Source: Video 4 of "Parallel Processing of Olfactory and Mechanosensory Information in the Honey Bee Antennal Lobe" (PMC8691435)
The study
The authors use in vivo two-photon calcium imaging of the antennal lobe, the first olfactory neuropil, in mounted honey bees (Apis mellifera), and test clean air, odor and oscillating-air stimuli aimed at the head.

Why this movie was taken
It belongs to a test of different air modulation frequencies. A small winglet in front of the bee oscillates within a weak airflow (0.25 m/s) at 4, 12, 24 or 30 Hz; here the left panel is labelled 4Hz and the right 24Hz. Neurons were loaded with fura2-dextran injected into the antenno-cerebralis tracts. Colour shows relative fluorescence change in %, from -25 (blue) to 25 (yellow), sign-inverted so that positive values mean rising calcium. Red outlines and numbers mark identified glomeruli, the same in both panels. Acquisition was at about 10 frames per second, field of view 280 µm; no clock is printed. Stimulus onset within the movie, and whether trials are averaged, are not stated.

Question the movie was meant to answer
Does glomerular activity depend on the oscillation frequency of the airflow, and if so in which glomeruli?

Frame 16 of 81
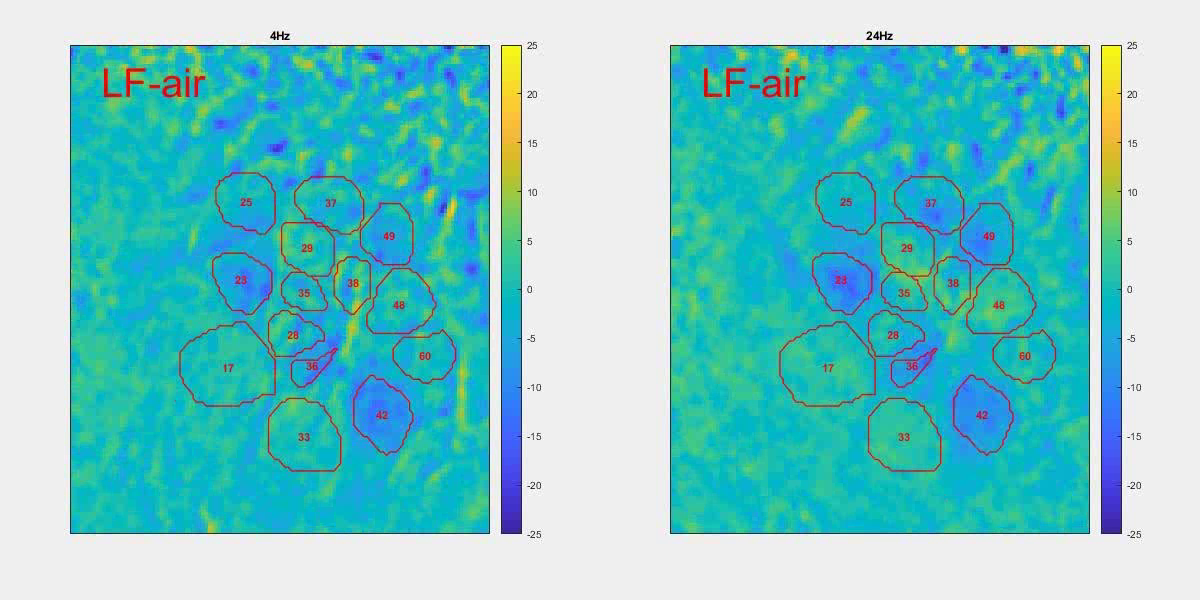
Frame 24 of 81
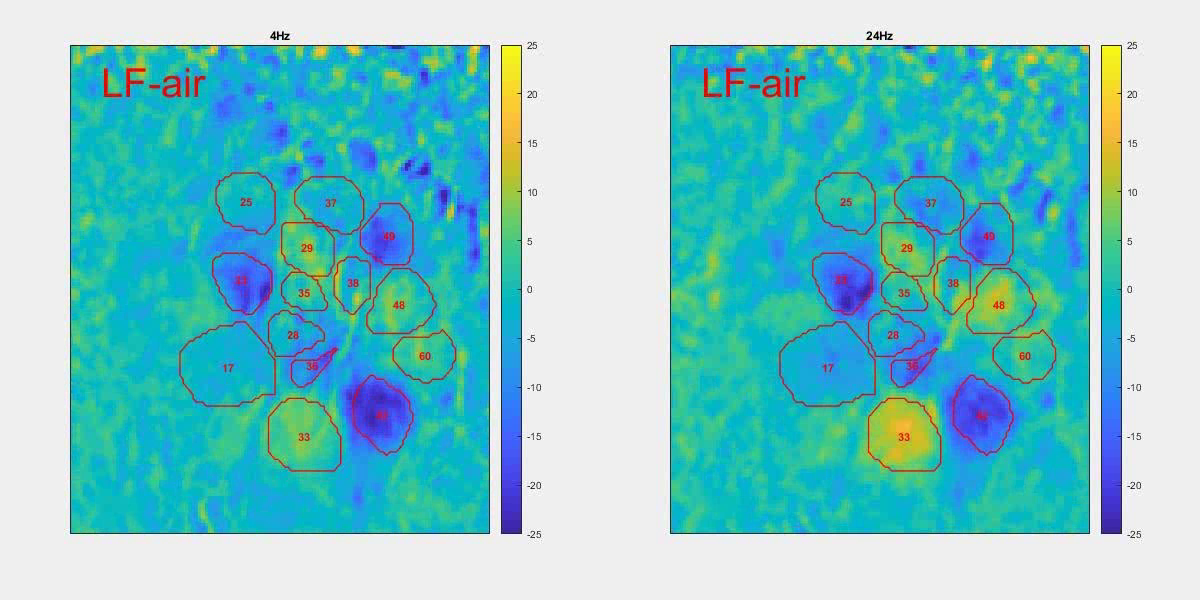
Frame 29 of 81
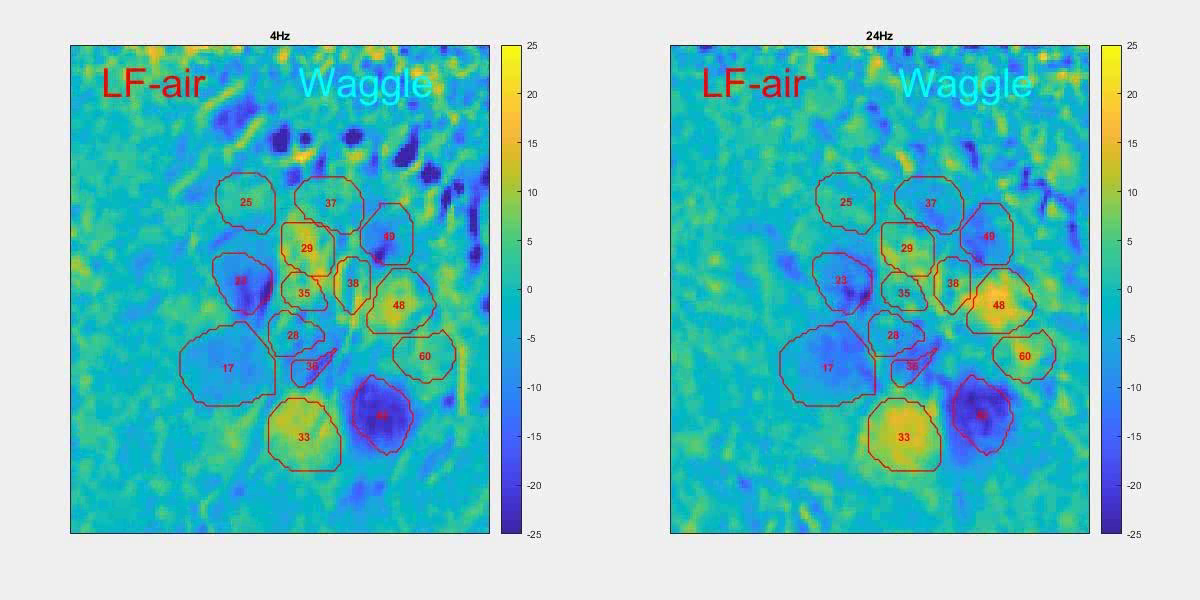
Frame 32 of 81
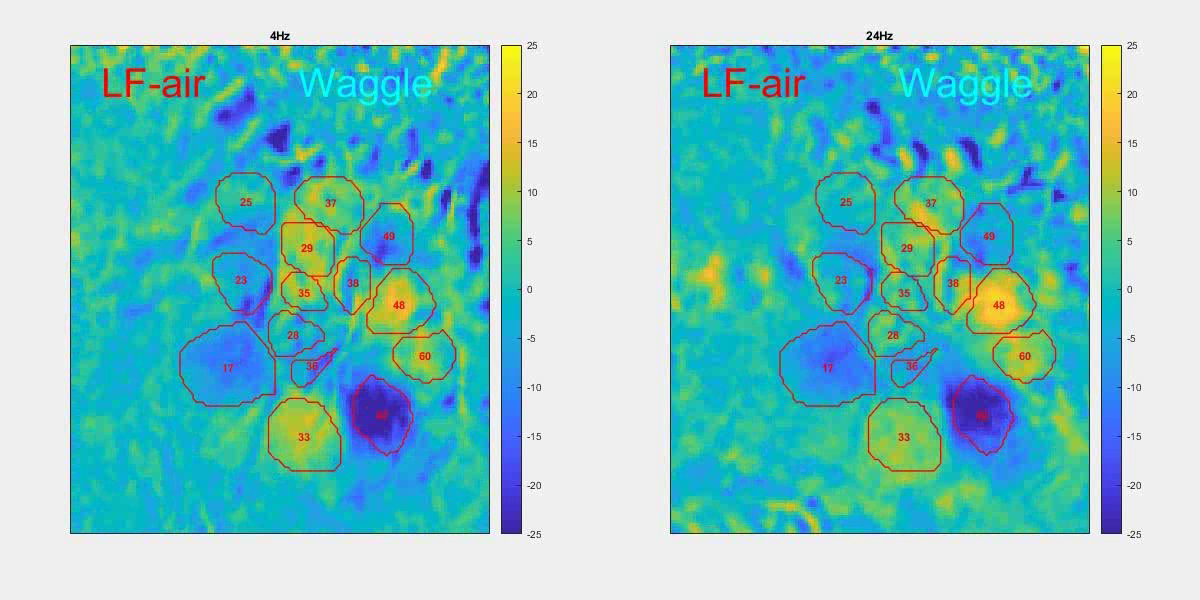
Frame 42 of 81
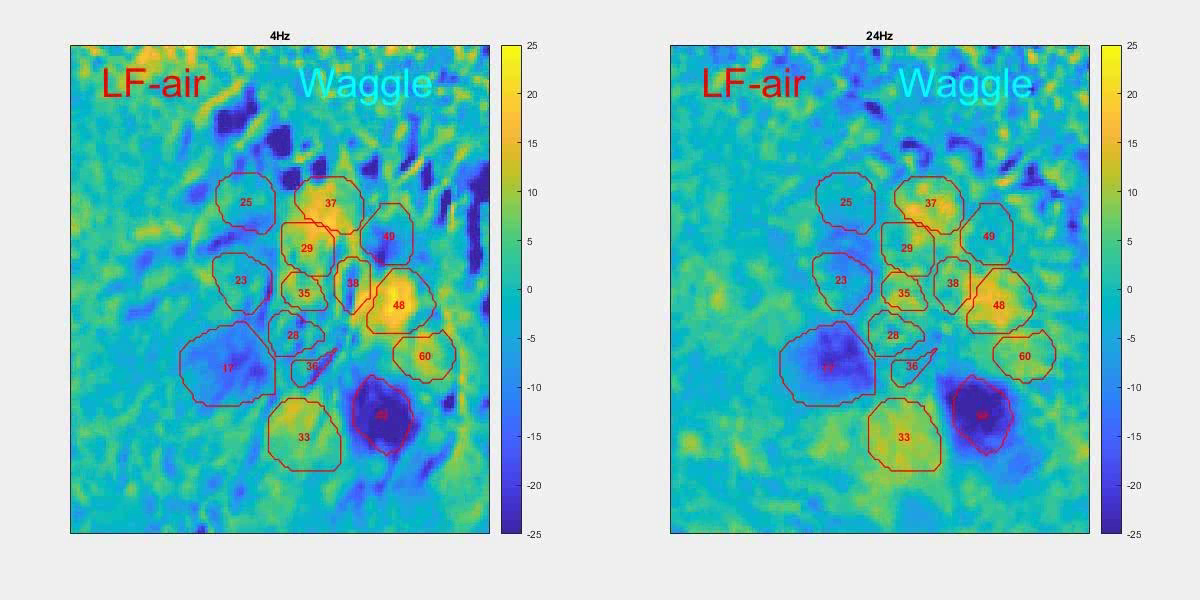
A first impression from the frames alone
Glomerulus 23 is suppressed by steady air, returns near rest during oscillation, and is suppressed again about a second after the Waggle label ends. Seen: projection-neuron calcium in 23 falls to about -14 to -19% after LF-air appears. It recovers within a few frames of frames 29-32, stays within a few percent of rest through frame 62, then drops to about -13 to -18% by frame 70, at both 4 and 24 Hz. Simple adaptation would not restore the suppression while the air stays on, and the notes report that 23 stays near -10% in air alone (Video 1). The glomerulus therefore seems to separate steady from fluctuating air. Inference: mechanosensory input may relieve inhibition. A less exotic possibility is that clean laminar air washes away ambient odor that tonically drives 23, and the winglet mixes it back in.

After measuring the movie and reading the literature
One smell centre tells steady from wobbling air
A single processing unit in the bee's smell centre is silenced by a steady breeze, returns to about its resting level while the breeze is wobbled, and is silenced again afterwards; the effect is real, but the source paper already plots and tests it.

The antennal lobe is the bee's first smell centre, and its output neurons here respond to clean air. The first reader saw glomerulus 23 fall in steady air, return to rest while a winglet shook the air, and fall again after it stopped.

The pixels agree. Glomerulus 23 goes to -14% in air, -1.6% during 4 Hz oscillation and -19% afterwards; the 24 Hz panel gives -17, -2.8 and -14%. The signal fills the glomerulus evenly and survives subtraction of background patches, though background shifts make the plateau uncertain by about 3 points at 24 Hz.

The other movies act as controls. The sequence appears in 4 of 4 panels with winglet and airflow, and in 0 of 4 with airflow but no winglet. Odor in the same window deepens the suppression instead. Simple adaptation fails, although steady high flow alone does relax part-way, from -14 to -8%.

The cause most likely is air fluctuation sensed by the flagellum, as the authors argue: the winglet without airstream raises 23, and coating the flagella removes air and winglet responses but not odor responses in the examples shown. Glomerulus 23 is not among those examples, so odor mixing is weakened, not excluded, for this glomerulus.

The mechanism is untested. In low flow the recovery exceeds the sum of the separate traces by 6 to 9 points, which would suit release from inhibition; in high flow, after background subtraction, simple addition fits. The winglet-only trace also drifts. The delayed return of suppression is shared by other glomeruli, so it is no special memory of 23.

The source paper already has the finding. Figure 3G is devoted to glomerulus 23 and shows dip, recovery and second dip in the mean across bees, with some bees not suppressed by air. Supplementary Figure 5 shows it more plainly beside its controls. Table S5 gives a 6.3-point winglet effect in low flow, with the largest t value in that table. The other papers opened, read by keyword, offer no closer case.

What is left is small: 23 at 4 Hz is not plotted. It ends nearly as restored as at 24 Hz, but early on gains 7.6 points against 12.0, in one averaged trace per frequency. That is a lead for the authors' 12 and 30 Hz data and other bees, not a result.

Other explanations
1. Ambient odor washed away by clean air and mixed back: about 12%. For: 23 is suppressed by charcoal-filtered air and no odor measurement exists. Against: all but one tested glomeruli respond to the winglet alone, and coating spares odor but not winglet or air responses in the examples. The deciding test, 23 in coated bees, is not shown.
2. Movement, focus or display artefact: about 2%. Against: confined to the outline, uniform over its quadrants, survives background subtraction, repeated in 4 of 4 panels. For: image shifts at frames 12 and 72 and background shifts up to 6.3% in Video 3.
3. Adaptation: under 2% as the whole cause. Video 1 low flow holds -11 to -12%, and suppression returns with air still on; partial relaxation does occur in high flow.
4. Any second stimulus at that time: under 2%. Odor in that window deepens suppression in 2 of 2 panels (Table S3 -3.79 in low flow).
5. Antennal joints or Johnston's organ: about 4%. Pedicels were fixed with n-eicosane, flagella free; passive bending not measured in the movies.

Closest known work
PMC8691435 (source, opened): nearest and the same finding; what is left is only 23 at 4 Hz.
PMC9667105 (opened by keyword): review and model; summarises the bee result as diverse excitatory and inhibitory air responses; nothing on 23 in the passages read.
PMC13596557 (opened by keyword): model of air-response types in the bee antennal lobe, citing the source paper; passages read concern wind speed, not oscillating air.
PMC8529024 (opened by keyword): moth model of pulsed odor with mechanosensory input; no identified air-suppressed glomerulus in the passages returned.
PMC6731536 (not opened, listing only): vibration-sensitive bee interneuron DL-Int-1, a different pathway.

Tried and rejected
Outline-based segmentation failed because compression broke the red lines; fixed disks were used, and glomeruli 42, 48 and 37 show clear responses with the same measurement. Rejected: adaptation, generic second stimulus, image shift or neighbour bleed. The additivity test first leaned to relief of inhibition; after background subtraction high flow fits simple addition, so that lean is withdrawn. Late offset as a special property of 23 rejected, since other glomeruli share it.

